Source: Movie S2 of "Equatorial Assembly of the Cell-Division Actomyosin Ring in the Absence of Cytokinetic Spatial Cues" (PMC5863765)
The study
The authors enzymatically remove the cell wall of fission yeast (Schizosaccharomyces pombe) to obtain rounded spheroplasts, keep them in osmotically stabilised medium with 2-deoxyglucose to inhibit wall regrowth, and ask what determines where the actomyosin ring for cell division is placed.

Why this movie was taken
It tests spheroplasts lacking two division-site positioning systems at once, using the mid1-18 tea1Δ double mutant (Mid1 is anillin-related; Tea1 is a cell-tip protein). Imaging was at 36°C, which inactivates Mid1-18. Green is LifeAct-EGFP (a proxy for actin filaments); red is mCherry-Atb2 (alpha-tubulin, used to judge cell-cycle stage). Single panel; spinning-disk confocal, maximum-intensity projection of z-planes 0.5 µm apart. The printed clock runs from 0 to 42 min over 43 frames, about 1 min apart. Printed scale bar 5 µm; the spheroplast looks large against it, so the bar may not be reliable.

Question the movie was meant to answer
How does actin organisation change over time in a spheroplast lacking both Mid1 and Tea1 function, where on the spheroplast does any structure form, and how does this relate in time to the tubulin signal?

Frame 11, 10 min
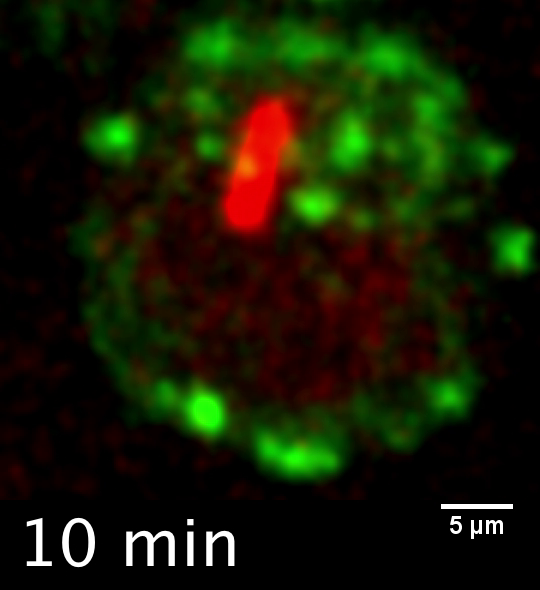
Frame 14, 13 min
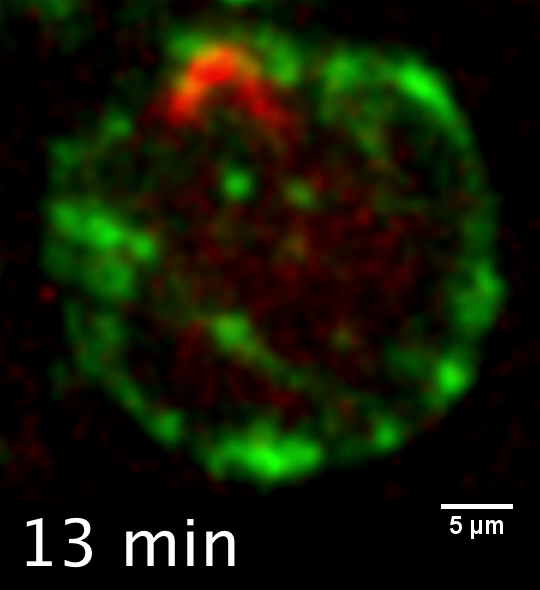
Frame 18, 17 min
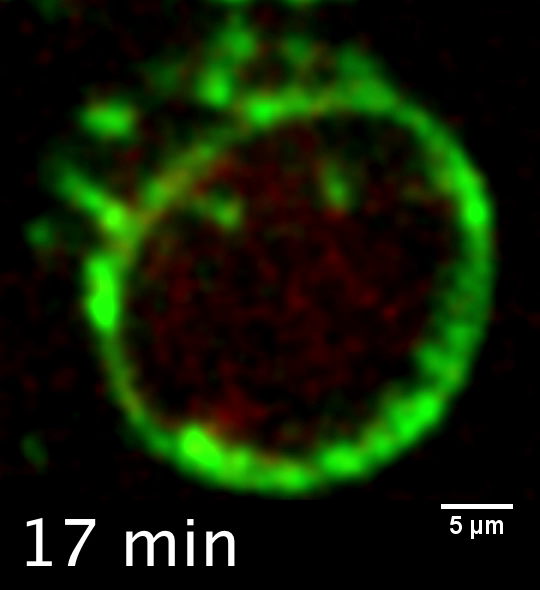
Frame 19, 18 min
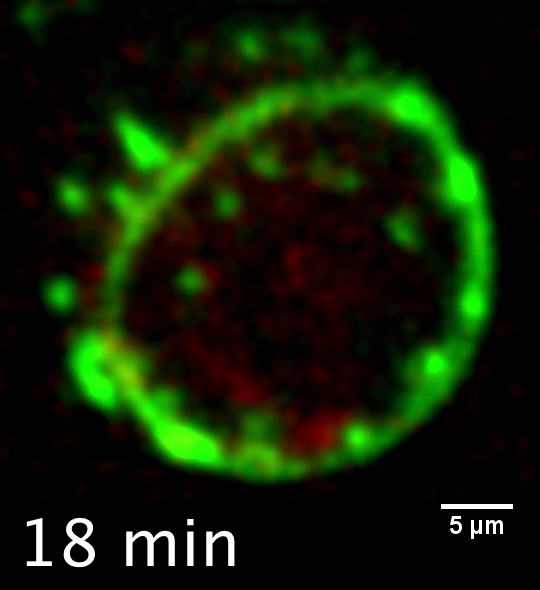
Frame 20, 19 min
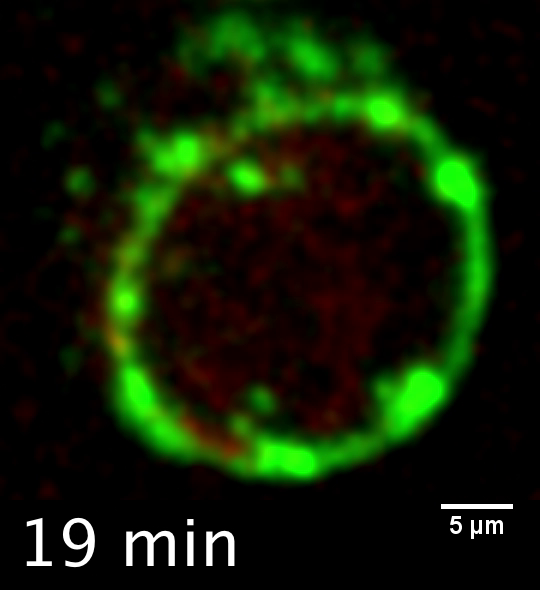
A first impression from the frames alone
The ring seems to assemble beside the elongated spindle rather than across it. Seen: at 12 min the spindle lies long and mostly in the image plane. At 14-15 min tubulin arches along the cortex, largely outside the new LifeAct arc, with one thin streak on or next to it. By 17 min the ring is seen only moderately tilted from face-on. Known: in walled cells the ring plane crosses the spindle axis, so the two genomes end up on opposite sides. Inference: once Mid1, Tea1 and rod shape are lost, ring orientation may follow cell geometry or pre-existing cortical actin instead of the spindle. Both spindle poles could then lie on the same side of the ring, or within its plane. Cell rolling between 12 and 17 min, or projection, could produce the same appearance.

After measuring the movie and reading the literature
Ring need not cross spindle in round yeast
In wall-less fission yeast the division ring need not lie square across the spindle, which the source paper already reports with measured angles; this flattened movie cannot show on which side of the ring the two spindle ends lie.

The test that matters cannot be run here: which side of the ring each spindle pole occupies needs the original z-stacks or pole and chromosome markers.

In a walled fission yeast cell the ring crosses the spindle, so each daughter inherits a genome. The first reader suspected that in this wall-less mid1-18 tea1delta cell the ring forms beside the spindle. The appearance is partly there. At 12 min the spindle is long and diagonal; one frame later it is a short cap; at 14-16 min it is a horseshoe bent along the cortex while actin gathers into a ring about 33 degrees from face-on. But raising the red signal shows the left arm running well inside the ring outline. The 12-to-13 min step is the least similar neighbour pair examined, and one frame is a shifted copy, so the earlier direction cannot be compared safely with the later ring. Lifting the horseshoe onto a sphere, with errors added, allows poles on opposite sides, on one side, or near the ring plane, depending on unknown depth.

The other movies narrow this only a little. In one of six cells, the compressed one, the spindle extends across the opening of a nearly face-on ring. Its side view shows it is not flat, so a tilt up to roughly 35 degrees remains. One of six, a small-ring swinholide cell, shows the spindle running into the ring. Four are undetermined. In the DMSO cell two late tubulin foci lie outside the ring on one side, but while the ring formed only one end was clearly outside.

The source paper already reports the main point: no relationship between spindle and ring axes, from parallel to perpendicular, in 20 spheroplasts of this genotype. It attributes ring placement to actin bundles taking the path of least curvature, with compressed cells as support. Geometry as the cue is their inference; nothing here tests it.

One residue remains. A random line meets a plane at shallow angles more often than steep ones. My reading of Figure S2B has 10 of 19 cells above 54 degrees, where 3.6 are expected if the angles are three-dimensional; there is no excess if they are two-dimensional. I found no description of the angle measurement. If three-dimensional, this counts against full independence. The finding is therefore already in print, with pole side and any weak bias left open.

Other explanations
(a) The spindle straddles the ring in the main cell, and projection hides it. Sphere lifting with 2,000 jitters per case (hand-read points, assumed ring offset): if the two arms lie on opposite faces, poles fall on opposite sides in 17-100% of trials over six frame/ring cases (above 60% in 5 of 6); if on the same face, in 0% (three cases) or 31-84% (three cases). A pole is often within 0.2 R of the plane. Depth signs are unknown. About 55%.
(b) Both poles on one side in the main cell: allowed in the same-face cases, no direct evidence. About 25%; the rest is a pole in the ring plane.
(c) Rolling or spindle swing between 12 and 17 min: supported by the 13-14 discontinuity. About 50%. It does not readily explain the compressed cell.
(d) The streak on the ring at 17-18 min is still spindle. About 15%.
(e) Partial coupling towards perpendicular: about 25%, depends on how the paper measured its angles.

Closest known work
PMC5863765 (opened, source; nearest): same genotype and same claim, n=20. Left as new: only pole-side scoring and the random-orientation check, neither established here.
PMC1913206 (opened passages): rings assemble in fission yeast compartments without nuclei or spindle poles (8 of 77 cells with Rlc1 rings), so a spindle is not needed for assembly; walled cells, no angle.
PMC6341079 (opened, my keyword search found no match; abstract only): geometry-based division site in S. japonicus.
PMC4425460 (abstract only): division-site cues differ between S. pombe and S. japonicus.
PMC11194556 (abstract only): ring-driven cell rotation in C. elegans; different system.

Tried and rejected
First ellipse-fit run gave no output and was repeated. Angle between the frame-13 spindle and the frame-18 ring: rejected for the 13-14 discontinuity. Pixel counts inside/outside as proof of pole side in the main cell: rejected, inside pixels may be on either face and the threshold lost the left arm. First sphere lift used single hand-read points and was replaced by a jittered one, which did not settle the side. My earlier claim that all 4 cell movies repeat the finding is withdrawn. Exact coplanarity in mmc6 withdrawn after the side view. Patch tracking for rolling not tried: neighbour-frame similarity too low.

